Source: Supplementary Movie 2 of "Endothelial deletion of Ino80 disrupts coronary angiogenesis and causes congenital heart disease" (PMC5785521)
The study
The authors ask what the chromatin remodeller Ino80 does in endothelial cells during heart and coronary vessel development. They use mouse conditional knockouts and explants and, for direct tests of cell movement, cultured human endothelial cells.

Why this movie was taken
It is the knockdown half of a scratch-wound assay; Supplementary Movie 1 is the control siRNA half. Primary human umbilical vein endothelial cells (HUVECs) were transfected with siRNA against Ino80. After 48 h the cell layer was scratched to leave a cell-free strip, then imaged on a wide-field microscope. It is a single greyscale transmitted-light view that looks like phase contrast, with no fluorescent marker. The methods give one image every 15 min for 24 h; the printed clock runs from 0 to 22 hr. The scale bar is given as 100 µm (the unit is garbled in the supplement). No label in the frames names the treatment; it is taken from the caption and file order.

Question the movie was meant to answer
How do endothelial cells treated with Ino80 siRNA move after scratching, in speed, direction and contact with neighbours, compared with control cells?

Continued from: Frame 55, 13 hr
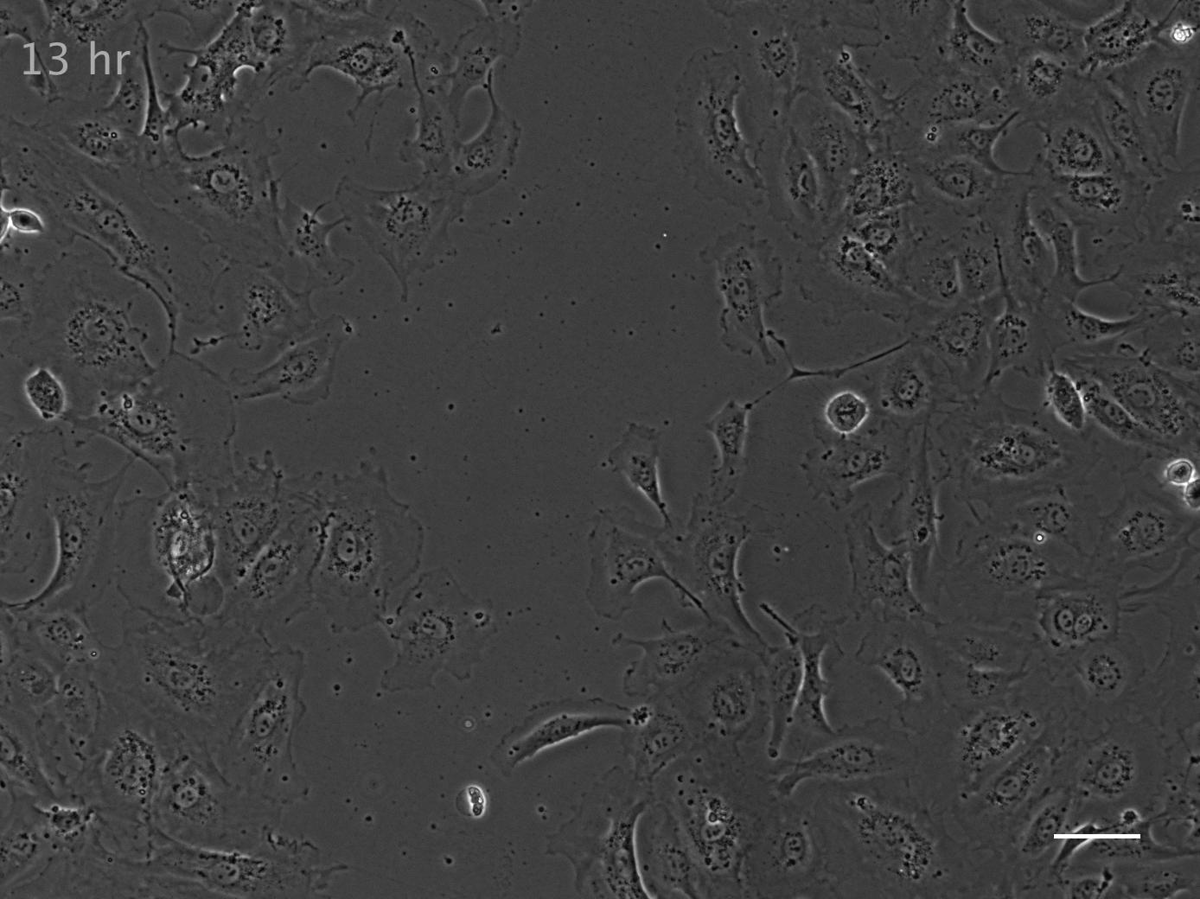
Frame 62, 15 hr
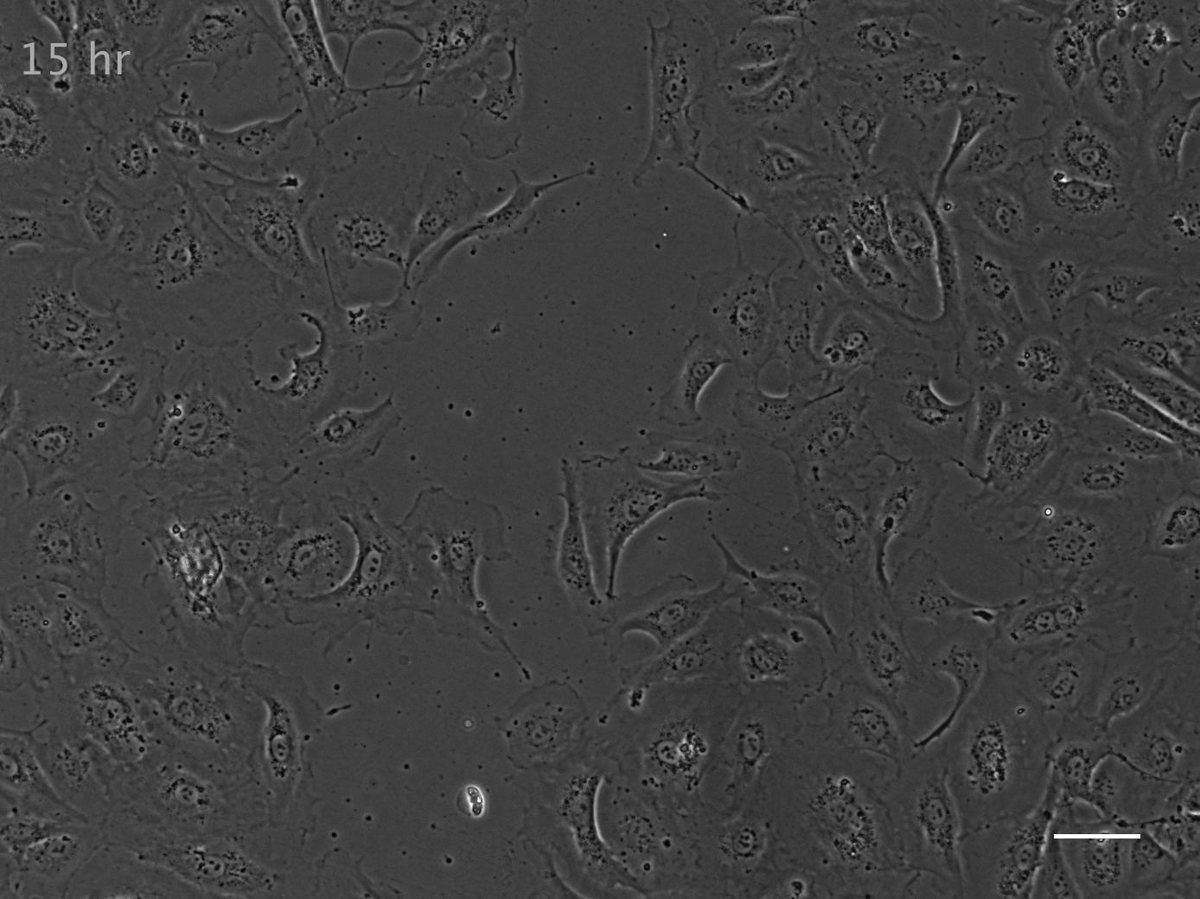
The endothelial cells narrow the gap mainly by stretching across it, while many bodies move along the wound, stay put or lose their neighbours. The leader beside the granular mass shifts about 90 µm along its edge but barely across, its thin tail ending close to a cell of the opposite sheet; contact there is unclear. Farther along, one leader elongates into a spindle whose tip comes within about 50 µm of the other front. Probably the fronts of these cells protrude strongly while polarity wanders and tails release late.

Contacts fail completely, then repair. Two neighbouring cells of the front opposite the granular mass lose every visible link by about 14 hr and lie alone in the gap for more than half an hour, regrowing arms in changing directions. They make no lasting headway, and by 15 hr they touch cells of their own sheet again, partly because followers have advanced to them. The strained strand also disappears by 14 hr, and its outer cell hardly travels before followers press up against it. On the other sheet, holes opened behind smooth, curved edges close within about an hour.

The suspected metaphase cell divides, and two others pass from round to paired daughters that flatten, so proliferation keeps supplying cells.

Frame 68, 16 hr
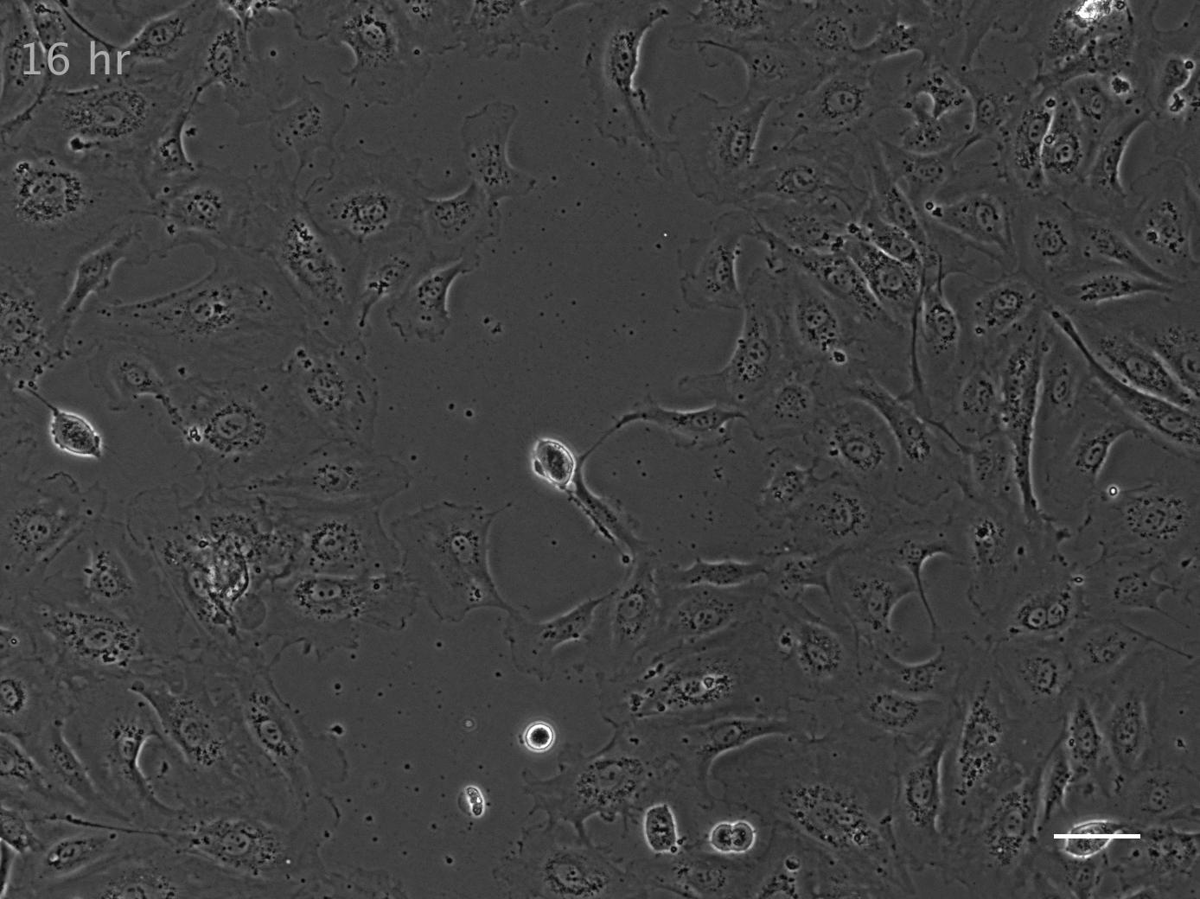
The endothelial cells probably make their first bridge across the gap here, partly through division. A narrow border cell rounds up and becomes a doublet within about half an hour, and its daughters respread soon after. One of them, followed by position, now appears to touch the tail of the leader beside the granular mass, whose own body barely moves. Phase contrast cannot show whether a junction forms.

The daughters' broad neighbour travels with them, then abruptly rounds by 16 hr, still held by thin processes. It is probably entering mitosis, and its drawn-out links to the sheet border a large hole behind it. Just behind the same front, another cell rounds and splits into daughters that flatten side by side, so Ino80 siRNA leaves respreading intact.

Elsewhere the spindle leader's tip snaps back roughly 90 µm early on, again suggesting that adhesions yield to contraction, and most of the gap there stays open. A lone bright sphere in the gap could be mitotic or detaching.

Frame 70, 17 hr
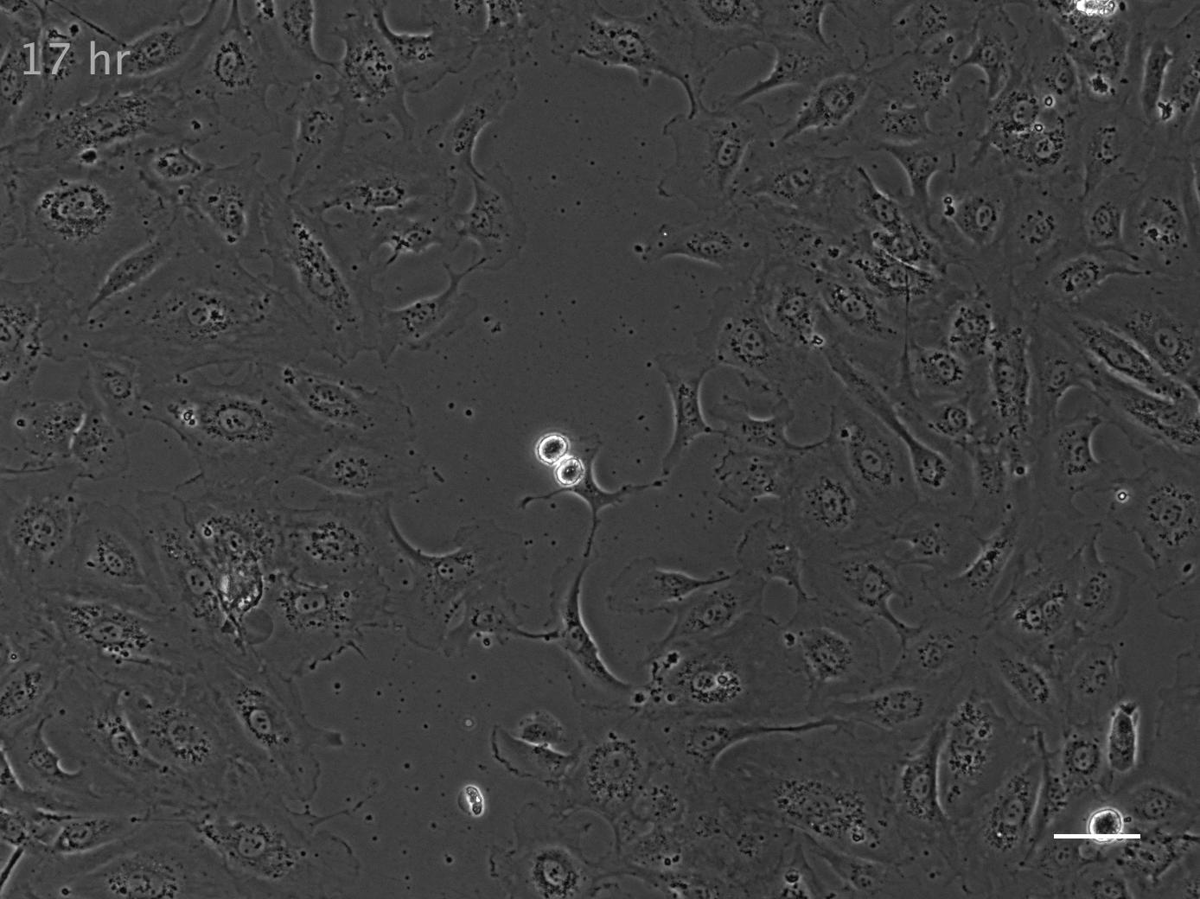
The endothelial cells strengthen the bridge across the gap, still by stretching. The daughter taken to touch the opposite leader moves roughly 90 µm farther toward it, while a thin process ties it to a border cell that itself bows into a crescent. The leader beside the granular mass spreads a lamellipodium alongside, so the two sheets now meet over more than a tail tip. Farther along, leaders on both sides extend, narrowing the gap locally from about 200 to 130 µm.

The rounded cell in the gap becomes two touching spheres, confirming mitosis. Its neighbour drops one long link to the sheet, then grows arms, one ending at or near a reoriented border cell. Contact is thus quickly rebuilt, probably by renewed protrusion.

The lone sphere puts out a thin skirt and flattens, ruling out detachment; a bright line across it might separate two daughters. Other rounded cells also respread, one as an apparent pair. Ino80 siRNA therefore leaves adhesion and division working here, while links stay thin.

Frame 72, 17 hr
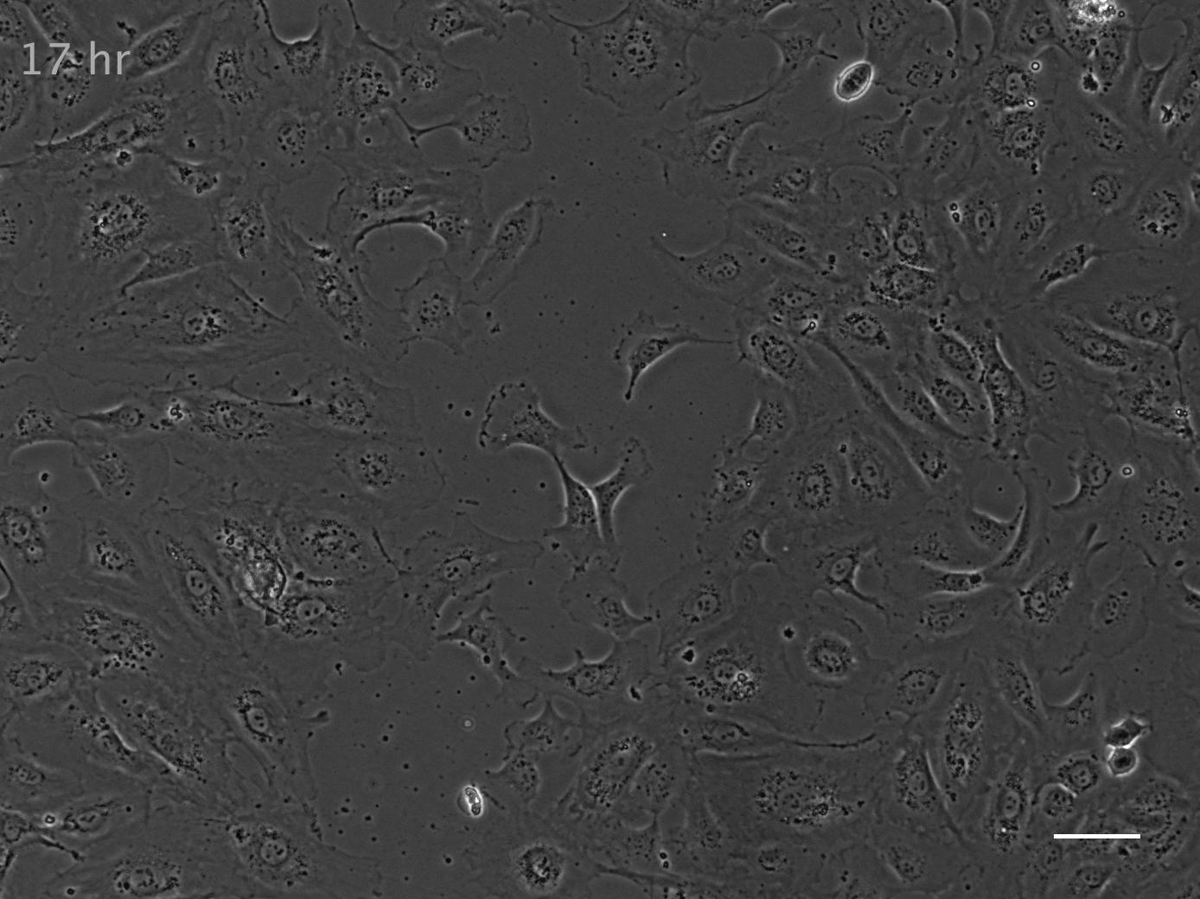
The endothelial cells turn the gap's thin links into a broader but still shifting group. Within under an hour, the two spheres flatten beside their neighbour, and three spread cells replace the cluster, probably both daughters and that neighbour. Two stay in contact while the third fans out on a short, taut stalk, so fresh daughters regain adhesion and protrusion quickly. The links to the crescent below and the border cell are lost, the crescent pulling back into a compact, armed shape.

That border cell then moves about 80 µm, swapping its blunt foot for a broad front while a thin tail still reaches the sheet; probably its rear adhesions release late. The leader beside the granular mass spreads a wide lamellipodium nearly to the opposite cells, but its body barely moves.

The former lone sphere now appears as two spread cells, supporting division. Near the far border, another doublet forms and a bright cell with a dark bar is probably in metaphase. Proliferation still helps fill the gap.

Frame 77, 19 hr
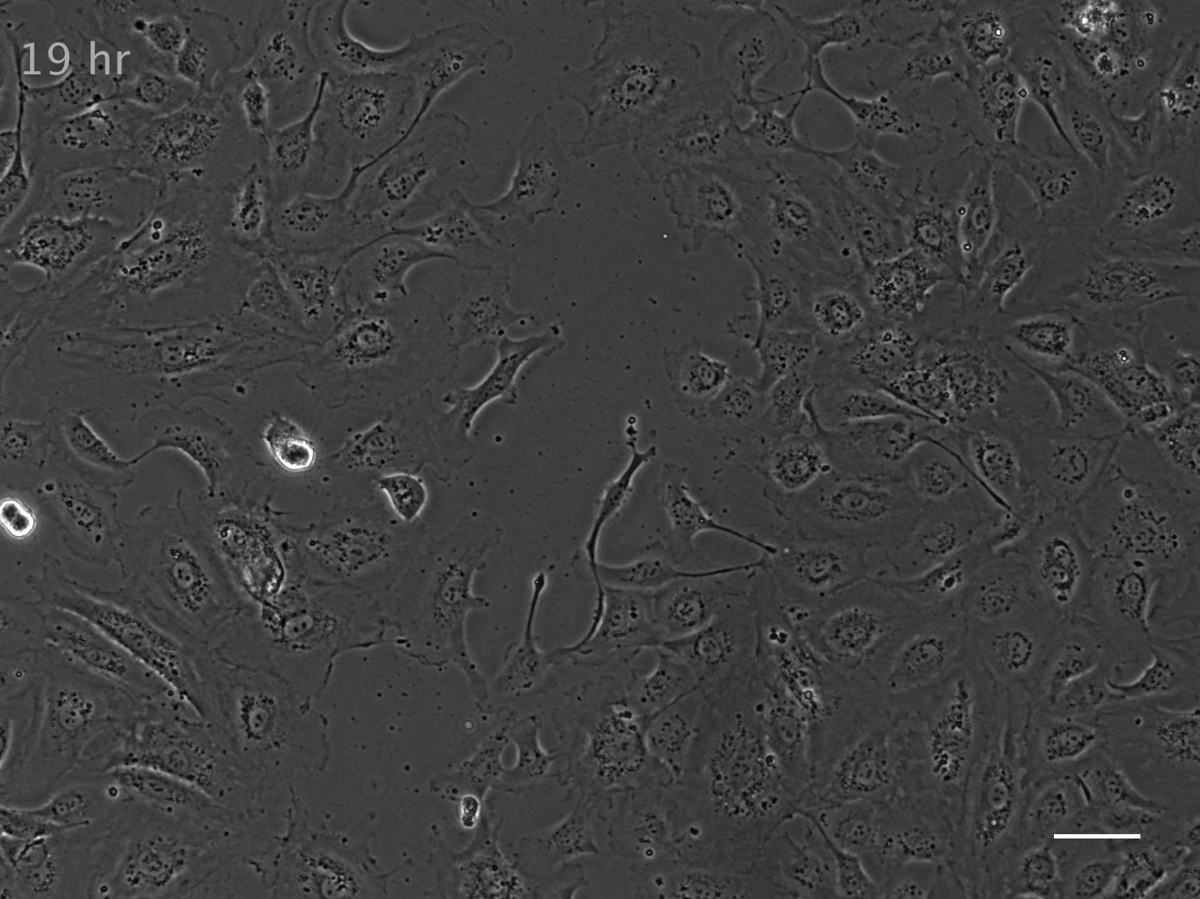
The endothelial cells break up the group in the gap rather than building it into a stable bridge. The fan-shaped cell loses its stalk to its partners by about 18 hr, then becomes elongated and ends at or near the opposite sheet. One former partner stretches into a spindle roughly 250 µm long, mostly along the wound, and the compact, armed cell beside it thins similarly after a brief reach toward the other side. Probably protrusion and contraction act at opposite ends while weak junctions fail to steer them.

Farther along, the lone leader reaches out, then withdraws about 60 µm and rejoins its own sheet, so some speed is spent reversing. Two followers behind the group move into the gap on long tails, probably held by late-releasing rear adhesions.

An angular border cell becomes a doublet and flattens within about an hour. Behind the opposite front, one cell rounds abruptly and another contracts, probably for mitosis, while concave-edged neighbours reopen holes. Control HUVECs must show whether such reversals are unusual.

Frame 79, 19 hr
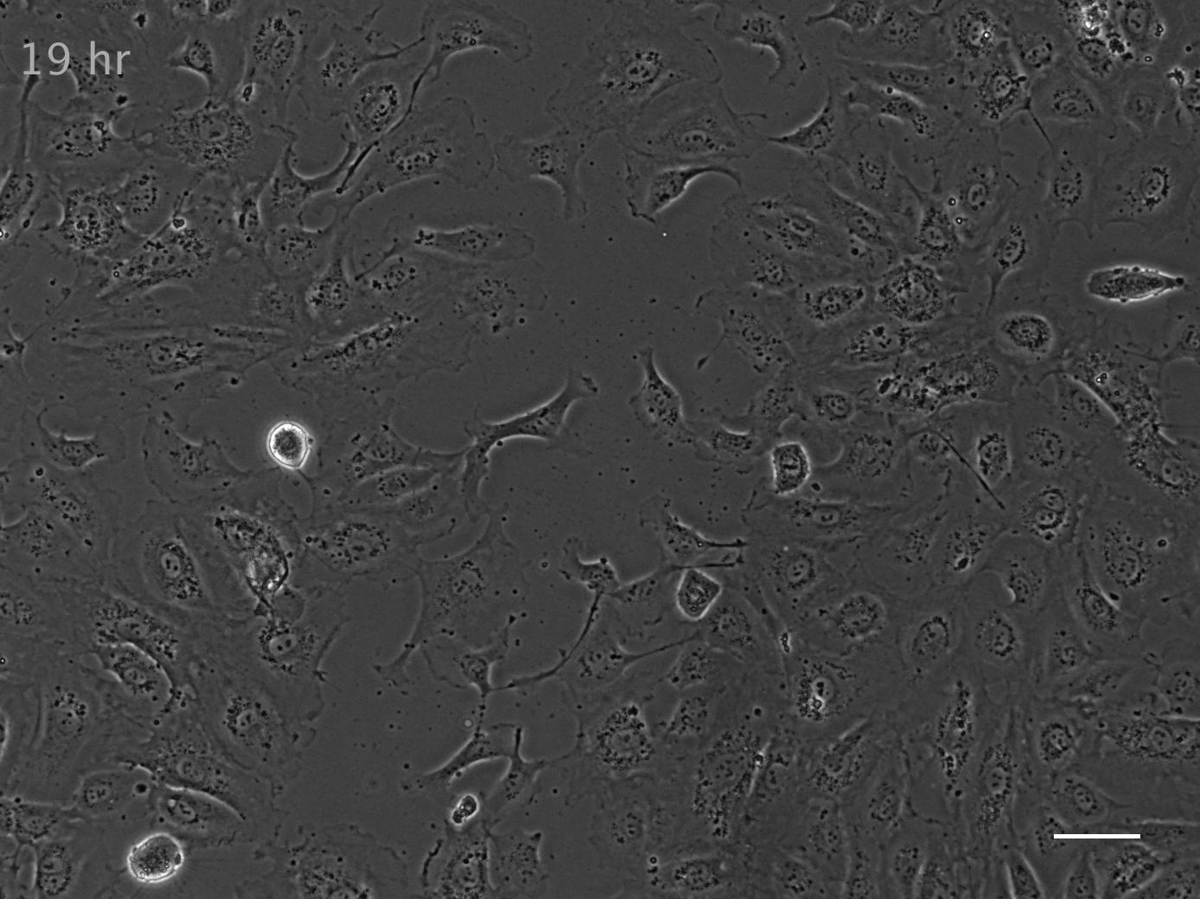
The endothelial cells turn over long processes and still draw the two sheets together. The long spindle pulls back its free tip by more than 100 µm, and its neighbour's thin arm collapses early in the interval. That neighbour reappears as a branched cell with thin links to the spindle's tail and a cell along the edge, and it ends at or near the leader beside the granular mass. Contraction probably outcompetes weak tip adhesions, while fresh protrusions find new partners.

Farther along, leaders advance from both sides, one elongating out of its sheet, and their gap narrows from roughly 130 to 50 µm.

The contracted border cell becomes a doublet and then two flat daughters, confirming mitosis. The abruptly rounded cell is now a full sphere, still undivided. Several cells newly round or contract, including two at the opposite front, probably to divide, so proliferation competes briefly with migration while adding cells.

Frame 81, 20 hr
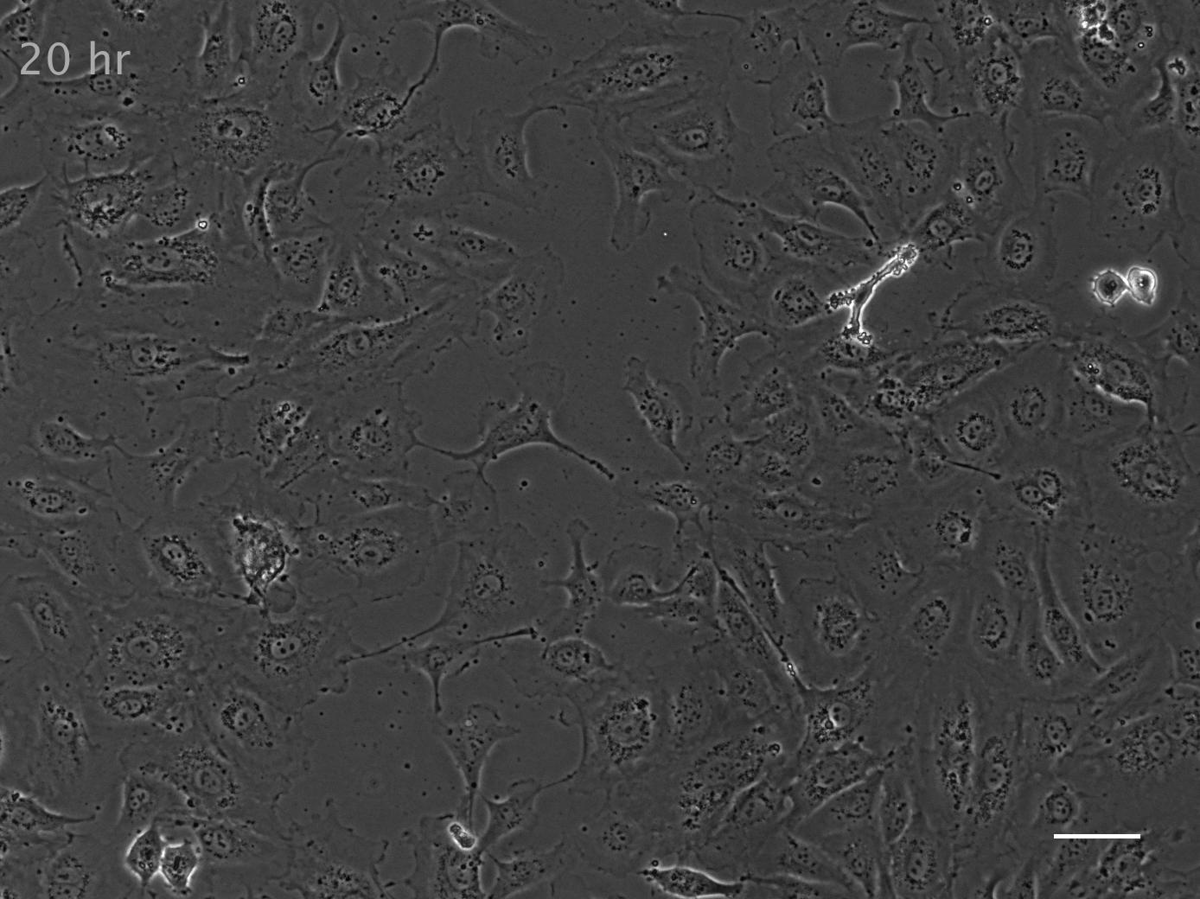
The endothelial cells complete a burst of divisions, while one behind the front probably dies. The sphere behind one front and two contracted cells at the other all become doublets early, then respread within the interval. Another round cell shows a probable metaphase plate before splitting, and a bright spindle deep in the sheet becomes a rounded pair. Ino80 siRNA thus leaves division and re-adhesion working in these cells.

Late and abruptly, a bright, beaded, Y-shaped body replaces a spread cell behind that second front, beside a newly opened space. This suggests apoptotic collapse, although extreme retraction is possible. One such cell cannot be blamed on the knockdown.

At the gap, cells still redirect more than they advance. The elongated leader arches and swings its leading arm along the wound, ending roughly 40 µm from the opposite sheet. The long spindle in the bridging group shortens into a compact cell, while its branched neighbour grows a new arm. Probably contraction keeps clearing old protrusions as actin assembly builds others.

